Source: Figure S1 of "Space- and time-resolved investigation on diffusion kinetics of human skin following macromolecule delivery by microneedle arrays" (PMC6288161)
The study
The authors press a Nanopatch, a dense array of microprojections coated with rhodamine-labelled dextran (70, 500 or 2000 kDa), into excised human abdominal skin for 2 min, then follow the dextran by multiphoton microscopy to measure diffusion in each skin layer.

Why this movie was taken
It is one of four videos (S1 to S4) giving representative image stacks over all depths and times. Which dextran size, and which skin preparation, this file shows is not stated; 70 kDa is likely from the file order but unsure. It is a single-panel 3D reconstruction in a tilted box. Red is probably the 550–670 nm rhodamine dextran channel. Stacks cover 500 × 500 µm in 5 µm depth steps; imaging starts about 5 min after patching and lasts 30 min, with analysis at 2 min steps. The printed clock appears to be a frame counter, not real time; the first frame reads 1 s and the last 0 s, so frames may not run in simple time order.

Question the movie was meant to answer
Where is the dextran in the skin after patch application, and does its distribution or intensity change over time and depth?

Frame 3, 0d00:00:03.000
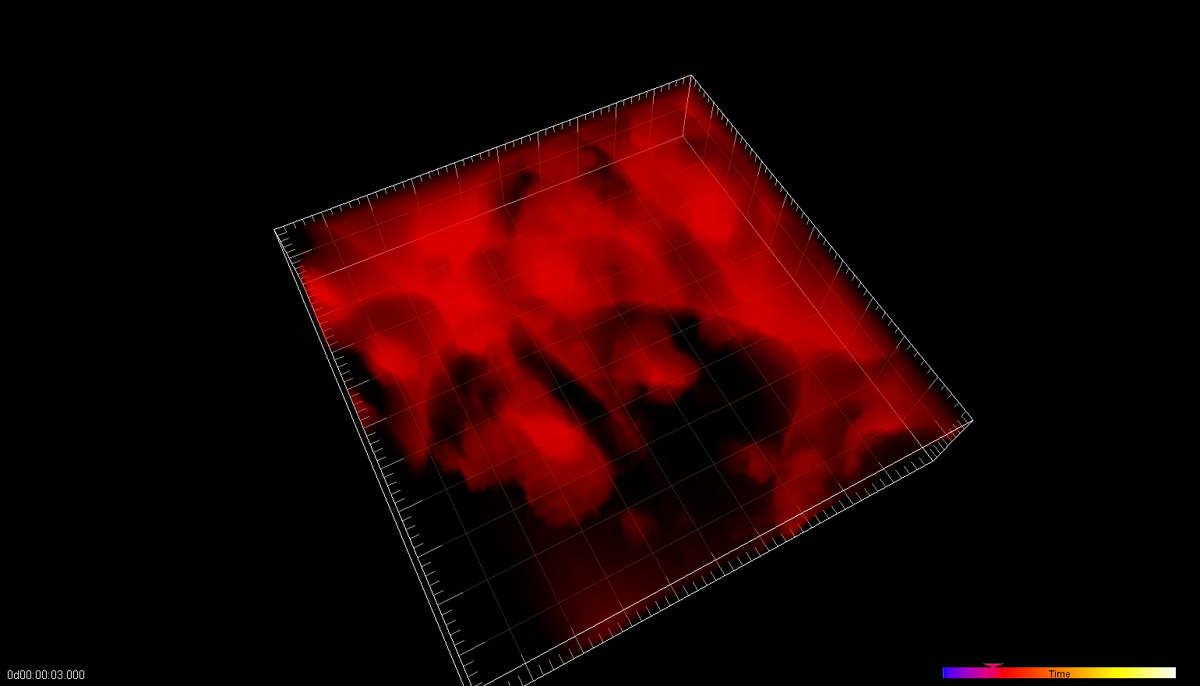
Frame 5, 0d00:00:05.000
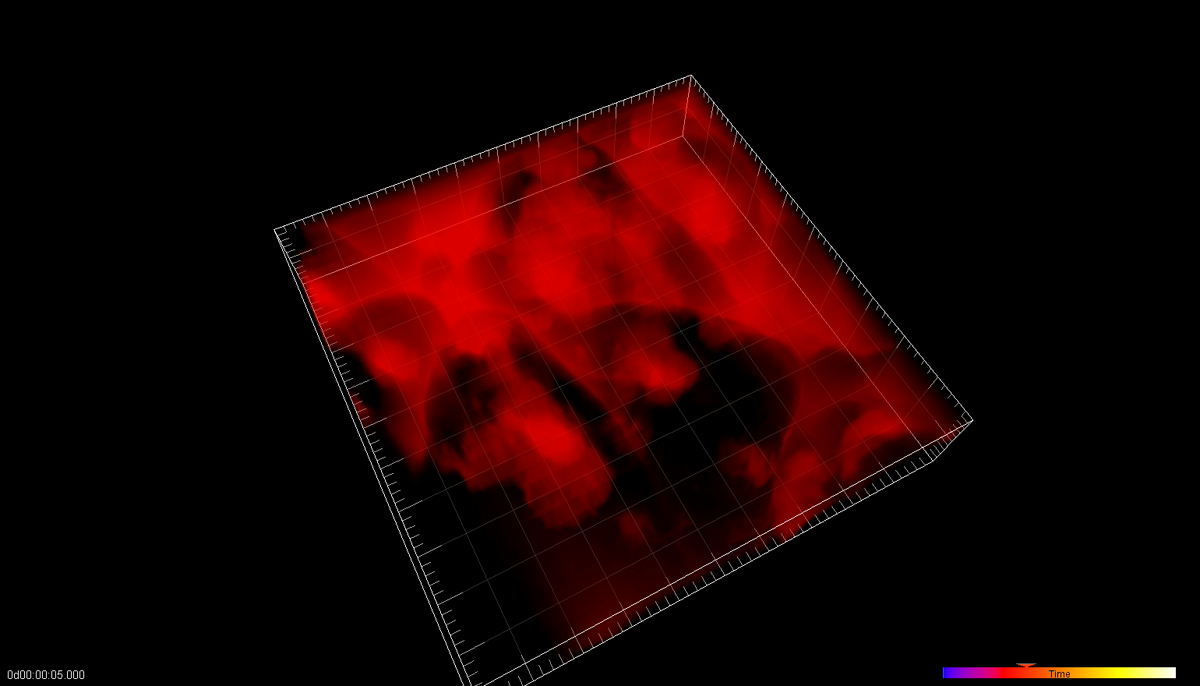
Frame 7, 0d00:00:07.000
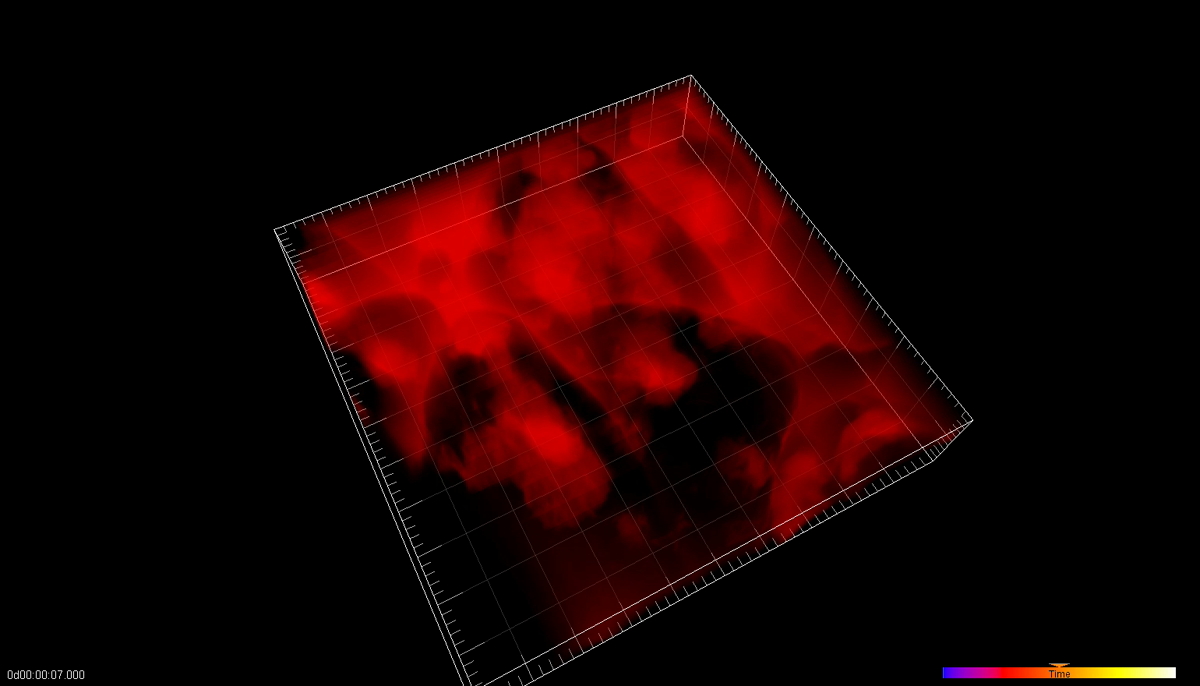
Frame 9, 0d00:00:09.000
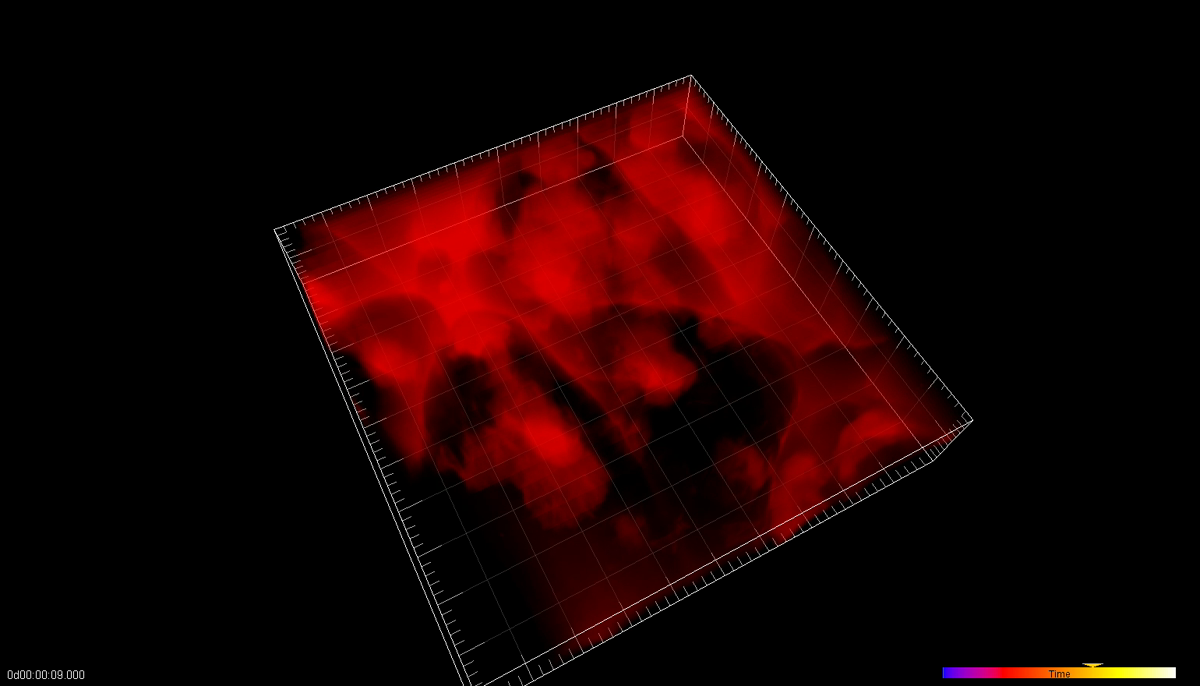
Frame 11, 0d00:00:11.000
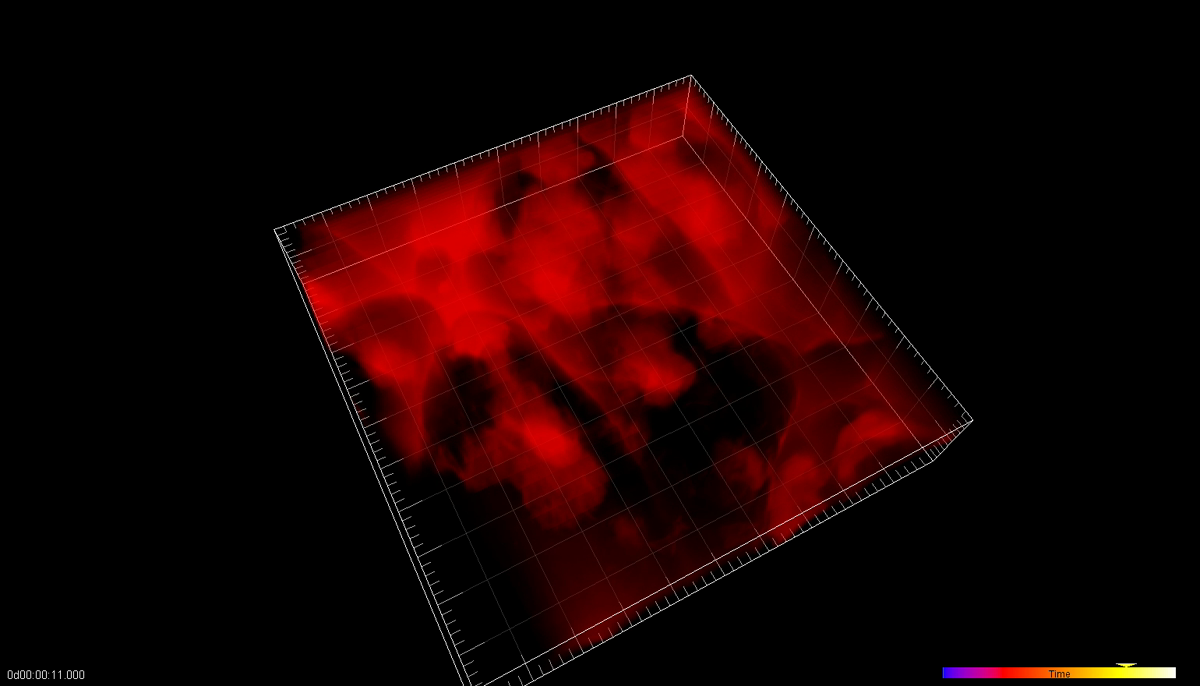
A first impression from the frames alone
The moving loss crosses a boundary that itself stays fixed. Seen: from about clock 3 a sharp, slightly scalloped line separates the emptied near-corner tissue from the still-bright sheet. It stays in nearly the same place through clock 14, even after the tissue beyond it has dimmed. A freely diffusing or purely optical front should carry its edge with it. Inference: the line may mark a real step in the skin, such as a fine furrow, the rim of a corneocyte plate or a crack in the barrier, so that dextran empties from one compartment and then the next. The contents would then change while the wall stays put, which a simple sliding of the whole tissue does not explain well.

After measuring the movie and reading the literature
Dextran fades past a slowly creeping skin edge
In one piece of human skin, red dextran fades across a sharp line that looks like the lip of a surface step; the line creeps rather than staying fixed, and skin signal moves into the same region at about the same time, so fluid being pushed aside is as plausible as chambers draining one by one, but the cause is not proven.

Dextran coating left by a microneedle patch lies in the punctures, on the surface and in furrows of human skin. The first reader saw red vanish from one corner across a sharp line that stays put, and proposed a wall with compartments emptying in turn.

What could not be tested comes first. The movies are renderings of a single stack: the supplement lists S1-S4 as two channels in two views. There is no second specimen, no raw section and no surface height, so cause is untested. The key available test, whether red loss and tissue gain match place by place, mostly failed. Their timing correlates at 0.79 over 161 blocks, but at only 0.03-0.25 once position is removed, and shifting one map by 24-48 px barely changes it; unsaturated S1 red gives 0.46.

What is seen: the line is real. It sharpens about clock 3 and survives as a thin ridge to clock 14 while both sides fade. It is not fixed. All 5 measured columns creep, by 7-27 px, while 6 of 6 landmarks move in another direction. Loss crosses it in a step: the 70% level is reached at clock 3-4 below and 6-7 just above. This part supports the first reader.

The green channel shows a dark furrow-like lobe whose rim lies near the later line by eye, which supports a surface step. Tissue signal then advances through the lobe at about 20 px per frame without pausing at the line, and gaps and puncture holes narrow. Green rises by over 10 levels in 164 of 209 red-losing blocks and in 130 of 502 red-keeping ones. Green usually comes first, in 142 of 154 blocks with S1, though in only 84 of 161 at the strictest S3 threshold.

My best reading, about even odds, is that skin swells, tilts or settles into the volume and pushes surface dextran away, the lip of a furrow keeping a residue. Against it stand the failed position control, tissue gain without red loss in 130 blocks, and the step at the line. Sequential clearing, plain sample drift and unmasking of green by departing dextran remain possible.

The paper reports surface and furrow deposits and explains fading by diffusion. Its figures measure punctures and do not describe the front, the line or tissue motion, so its diffusivities are not contradicted. Furrow retention and recovery of punctured skin are known. The finding is modest: a caution that near-surface clearance may include displaced fluid. Raw sections with surface height and total red over time would decide.

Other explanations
1. Compartments or furrows clearing in turn by diffusion or dilution at a real step (first reader). For: a 2-3 frame arrival step and red dwell at the line; failed block coupling. Against: 5 of 5 edge columns creep, and the wall is not fixed to nearby landmarks. About 20%.
2. Whole-sample drift, tilt or focus change alone. For: landmarks drift together by a few px and tissue enters at one corner. Against: the edge moves differently from 6 of 6 landmarks. About 12%; regional tilt is not separable from swelling.
3. Optical unmasking: green rises because dextran that shaded it leaves. For: same region and period; coupling unproven. Against: green is first in most blocks at three of four S3 thresholds and in S1, and gaps change shape; but at threshold 240 it is first in only 84 of 161. About 13%.
4. Bleaching or display scaling. Against: a local travelling front, with 502 blocks keeping their red; saturation does affect S3 timings. About 5%.

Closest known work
Nearest opened: PMC6288161 (source). Same data; reports dextran in furrows and clearance over 30 min, explained by diffusion. Left as new: the creeping edge and the travelling loss alongside a tissue front in this one stack.
PMC7075281 (opened, passages): OCT of microneedle channels in porcine skin, shallower at 4 h and nearly resealed at 24 h; says nanoparticles stay in furrows and wrinkles. Differs: hours, no moving loss front.
PMC4074889 (opened, passages): dye nanoparticles through microneedled porcine skin; no moving boundary found in the passages.
PMC9278764 and PMC4168723 (search abstracts only, not opened): skin-glass contact and surface topography, dry and wet; no dextran.

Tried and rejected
The 0.79 correlation of my first draft is withdrawn as evidence of local coupling: it fails the position and shift controls. Coarser tiles (21 of 48 px) give 0.78, green first in 19, but carry the same position confound. The lag depends on threshold: median 1, 1, 2, 3 frames at 240, 220, 200, 170. A check gave no output; the S1-S3 registration was rerun (correlation 0.83), enough to match the field but not depth. S4 was too opaque for timing (75.6 to 88.6). Dextran size of this stack was not established. Eight searches found no paper with this front.

